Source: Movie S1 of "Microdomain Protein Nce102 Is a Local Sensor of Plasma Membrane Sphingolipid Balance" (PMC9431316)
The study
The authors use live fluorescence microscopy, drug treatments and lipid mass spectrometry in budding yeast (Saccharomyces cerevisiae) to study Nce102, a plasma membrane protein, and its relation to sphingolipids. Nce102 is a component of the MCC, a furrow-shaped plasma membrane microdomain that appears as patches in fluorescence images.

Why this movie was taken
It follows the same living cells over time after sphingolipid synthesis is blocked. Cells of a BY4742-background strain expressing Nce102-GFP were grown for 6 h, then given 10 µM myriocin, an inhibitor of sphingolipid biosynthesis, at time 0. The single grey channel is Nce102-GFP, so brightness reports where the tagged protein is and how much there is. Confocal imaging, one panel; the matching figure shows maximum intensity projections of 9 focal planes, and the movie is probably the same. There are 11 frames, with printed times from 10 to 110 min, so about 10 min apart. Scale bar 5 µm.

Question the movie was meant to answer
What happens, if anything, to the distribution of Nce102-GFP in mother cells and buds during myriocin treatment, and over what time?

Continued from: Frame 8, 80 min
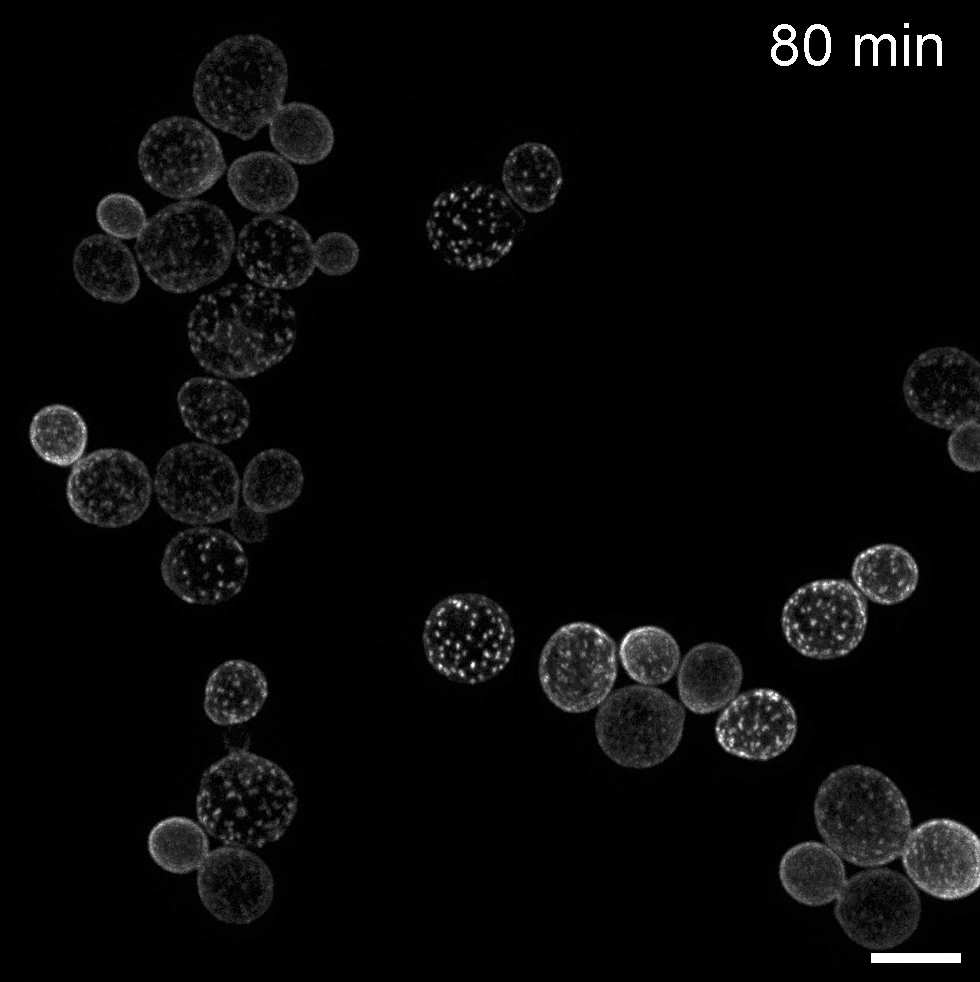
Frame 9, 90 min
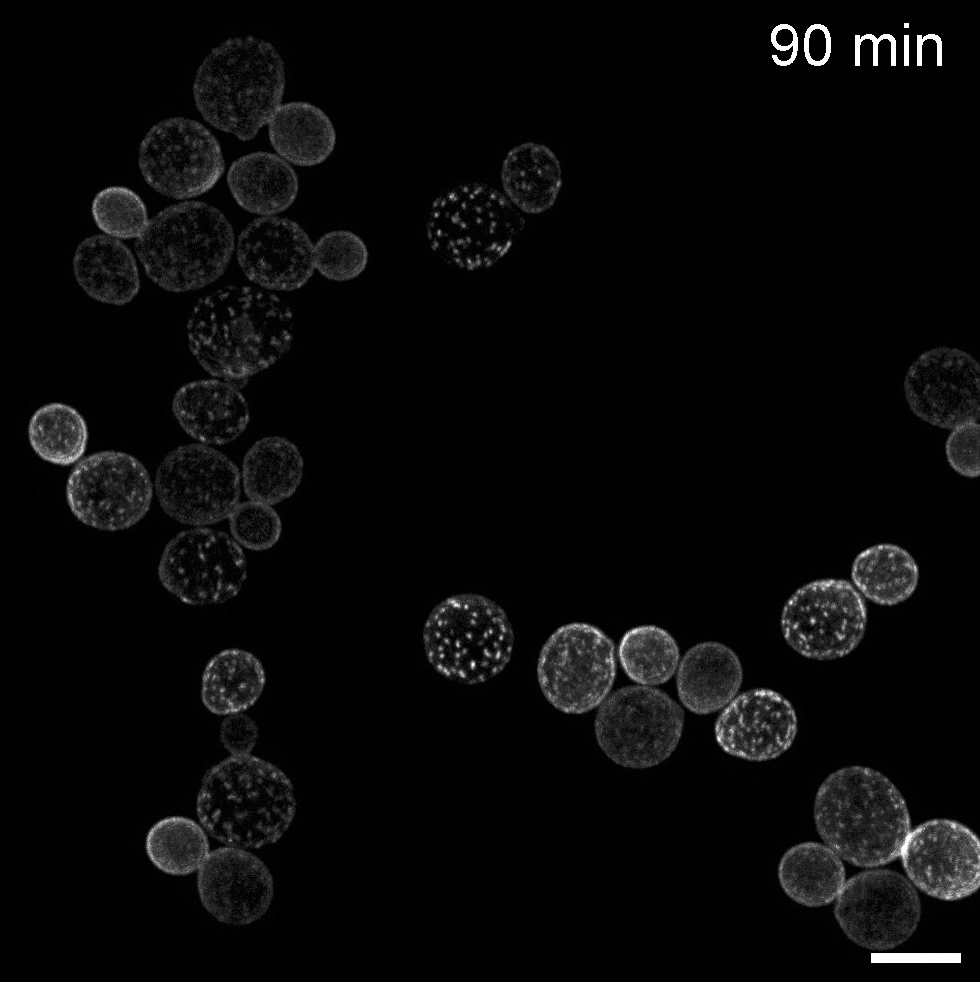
Nce102 is still losing its MCC concentration as young buds grow, while one bud gains patches as its growth ends. The younger mother that began to fade last interval is now clearly weaker while its bud enlarges, and the field-edge mother is nearly diffuse. In the left-hand cluster, the newest bud has expanded strongly with a smooth outline, pushing a neighbouring daughter aside, and its likely parent has dimmed further.

One large bright bud has stopped enlarging and now carries more distinct spots, while its neck has brightened sharply, probably as secretion turns to cytokinesis. As at 40 min, this favours delayed MCC assembly over a complete block; its mother is not fading further. Patches gained this way need not last: the daughter that divided around 50 min had them, and is now almost smooth without having budded. That loss fits continuing sphingolipid decline better than dilution by bud growth.

Cell-cycle entry continues: a large patchy mother has put out a tiny bud beside a neighbouring cell. Some patches in bright, non-budding cells look more elongated and stand out less, possibly from furrow remodelling, partial release of Nce102, or overlap in projection. The isolated cell still keeps strong patches.

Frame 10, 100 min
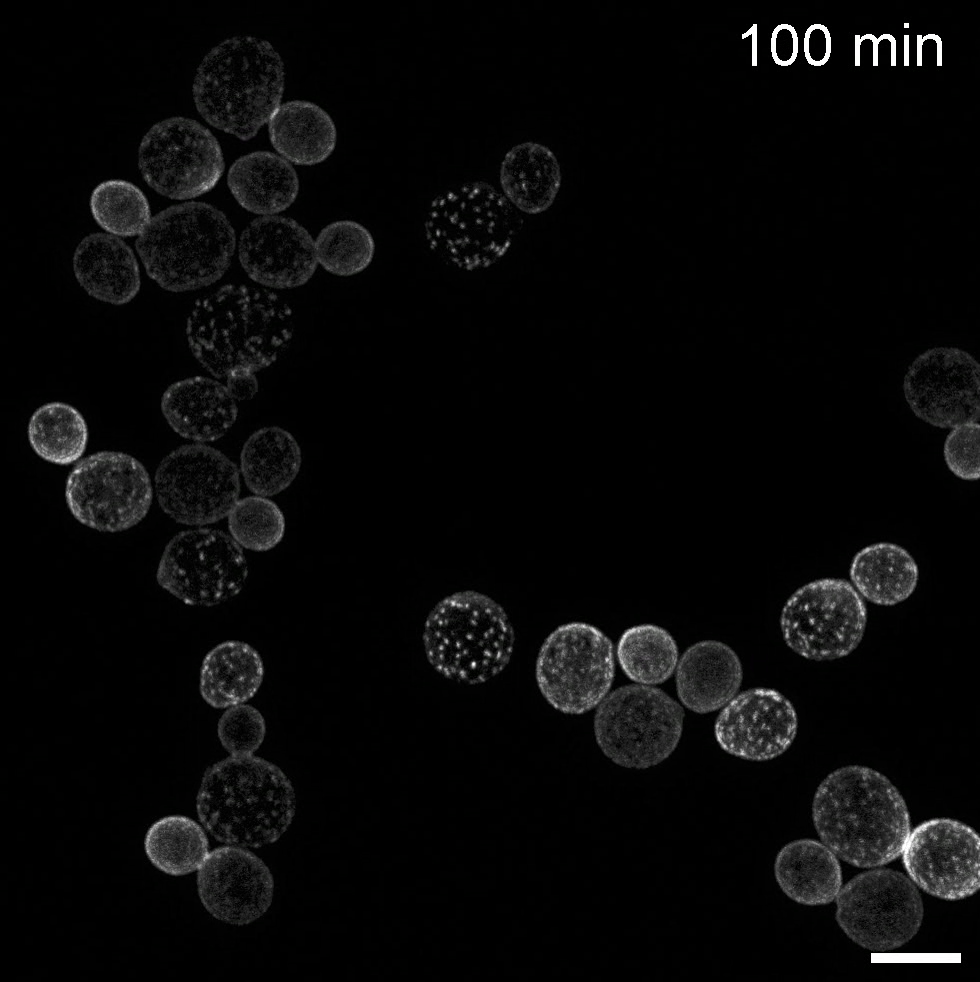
Nce102 keeps leaving MCC patches in mothers that are feeding young buds, while the new bud membrane fills with evenly spread protein. In the left-hand cluster, the newest bud is larger and clearly brighter, whereas its likely parent is now almost smooth. The younger mother that began to fade at 80 min has lost more patch contrast as its bud brightens. The axially budding mother has also weakened, although its growing bud remains dim, so transfer into the bud cannot be the only explanation; bleaching or turnover of Nce102 may contribute. Unbudded cells are not exempt: the bright, patch-rich cell beside the dim mother's daughter has steadily losing contrast between patches and membrane.

The large patchy mother's tiny bud is now distinct, dim and smooth, with bright signal at its neck, yet the mother keeps most of its patches, so loss probably lags bud emergence. The patchy cell below this cluster has developed a smooth, pointed bulge, possibly a bud starting. The large bud with the bright neck keeps its spots, but no separation is visible. In the uppermost mother, whose smooth bud has almost stopped enlarging, the neck has now flared sharply, probably as cytokinesis begins. The isolated cell still holds strong patches.

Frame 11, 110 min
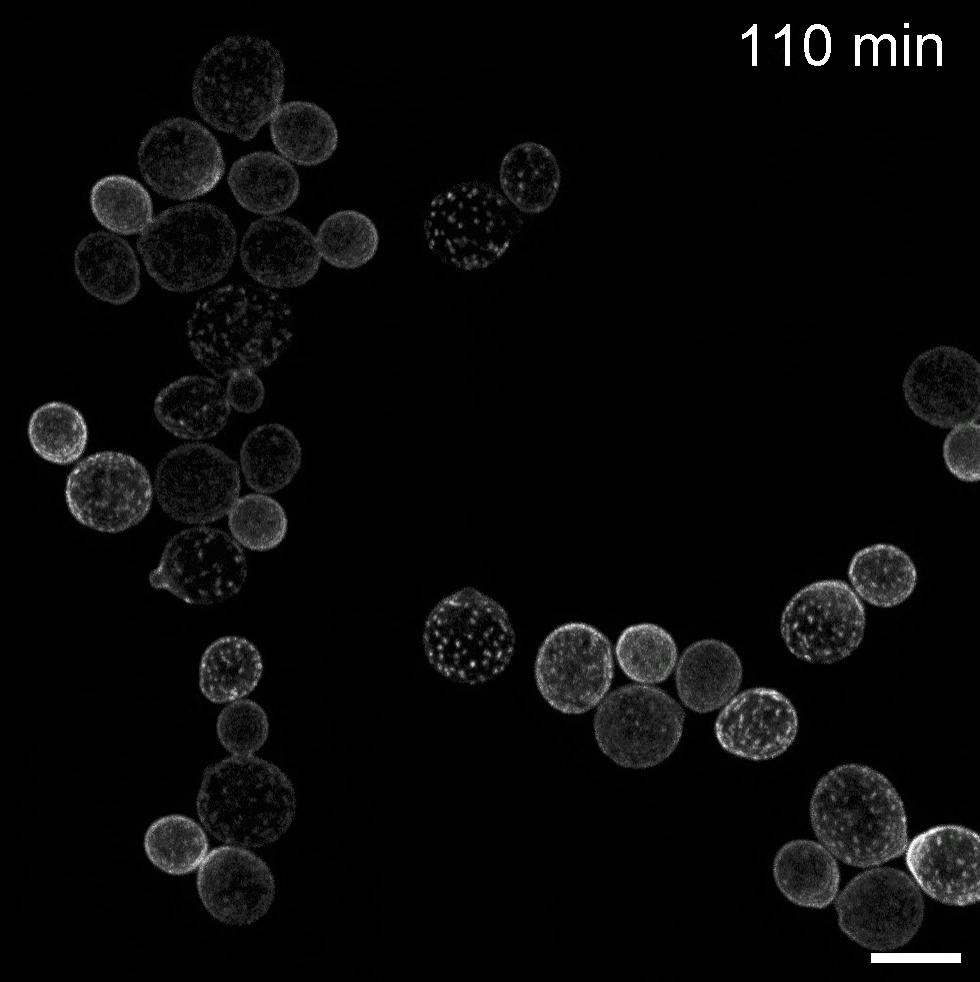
Nce102 is still leaving MCC patches in mothers with young buds, but the last interval suggests that the loss can partly reverse around division. At the large spotted bud, the bright neck has resolved into two outlines, consistent with cytokinesis. The daughter keeps its patches, and its mother's patches stand out slightly better. Probably, Nce102 returns to existing furrows once membrane growth pauses, since new MCCs are reported to form in buds rather than mothers [PMC3285718]; a focus shift could contribute. At another bright bud, the neck and the adjoining mother membrane have flared, probably as cytokinesis begins there, but that mother stays nearly smooth.

The isolated cell, patch-rich and unbudded throughout, now has a small smooth bulge, probably an emerging bud, while its patches remain strong. The bulge suspected at 100 min on the patchy cell is now a necked bud. In both, new membrane appears before marked patch loss. The large patchy mother's bud has grown as her patches weaken, and the axially budding mother has faded further.

Over 110 min, then, Nce102 redistribution appears first and most strongly with bud growth, but late in the movie it also reaches unbudded cells: the daughter that divided around 50 min is smooth, and another mother has blurred since her division. Without an untreated control, the movie cannot separate sphingolipid depletion from normal cell-cycle remodelling.

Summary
Budding yeast concentrate Nce102 in MCC patches, which other work shows are eisosome-supported furrows. Nce102 can also spread through the surrounding membrane, and is reported to leave the MCC after myriocin [PMC6723945, PMC7690685]. Myriocin stops new sphingolipid synthesis, so existing sphingolipids should decline through growth and turnover.

At 10 min, mothers hold many bright patches while small buds are dim and smooth. Budding and division continue, and several expanding buds fill with evenly spread Nce102-GFP by 40 min. Patches then fade in budding mothers, clearly by 60 min and in later-budding mothers by 80–110 min. Secretion probably supplies the bud, perhaps with Nce102 released from the mother.

The isolated cell keeps its patches, even as it begins a probable bud at 110 min. Some buds gain patches once expansion ends, so MCC assembly is not fully blocked. Around 90–110 min, patches strengthen again in the large mother whose bright neck resolves into two outlines. Redistribution starts with bud growth, but from about 70 min some unbudded cells also lose patch contrast, including a daughter that had been patchy at 50–60 min.

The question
The movie answers this partly. In many budding mothers, Nce102-GFP changes from patches to a weaker, more even membrane signal, while their buds often enlarge and become brighter than the mothers without clear patches. The change begins around 40 min, is clear by 60 min, and involves many more cells by 90–110 min; comparing 10, 60 and 110 min shows it best. It is not universal: the isolated cell and some other patchy cells keep their patches, and some daughters acquire them, though not always lastingly.

Overall brightness is nearly identical in every frame while noise grows, so intensity was evidently equalised. Absolute gain, loss and bleaching therefore cannot be read; patch contrast within a cell and bud-to-mother differences are safer. Uniform bleaching would not produce those differences, but fresh GFP beside bleached older GFP could contribute. Without an untreated control, a pre-drug frame or a sphingolipid measurement, the movie cannot assign the change to sphingolipid loss.

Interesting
1. Nce102 can re-concentrate around division, but does not always stay. Patch contrast recovers in one large mother between 70 and 110 min. In contrast, one daughter gains patches by 50 min and loses more than half their contrast between 60 and 110 min, unbudded and still bright. Retention may depend on both cell-cycle stage and lipid supply. I am moderately sure of these changes, less of the cause. Tracking Nce102 with Pil1 and a cell-cycle marker, with and without myriocin, would test this and show whether the furrows themselves persist.

2. In some patch-retaining cells, including the upper isolated mother, signal between patches falls until the outline is barely visible by 110 min. The MCC may hold Nce102 while free protein is lost. Confidence is low: intensity equalisation may push dim signal toward black, and endocytosis is reported to be blocked when sphingolipid synthesis is inhibited [PMC7690685]. Unprocessed images, endocytosis mutants and photobleaching controls would help.

3. Many buds become brighter than their mothers, suggesting unequal inheritance of Nce102 or delivery of newly made protein. The contrast is clear, its source unknown; myriocin is reported to induce Nce102 expression [PMC6723945]. Photoconverting mother Nce102 would separate inherited from newly made protein.

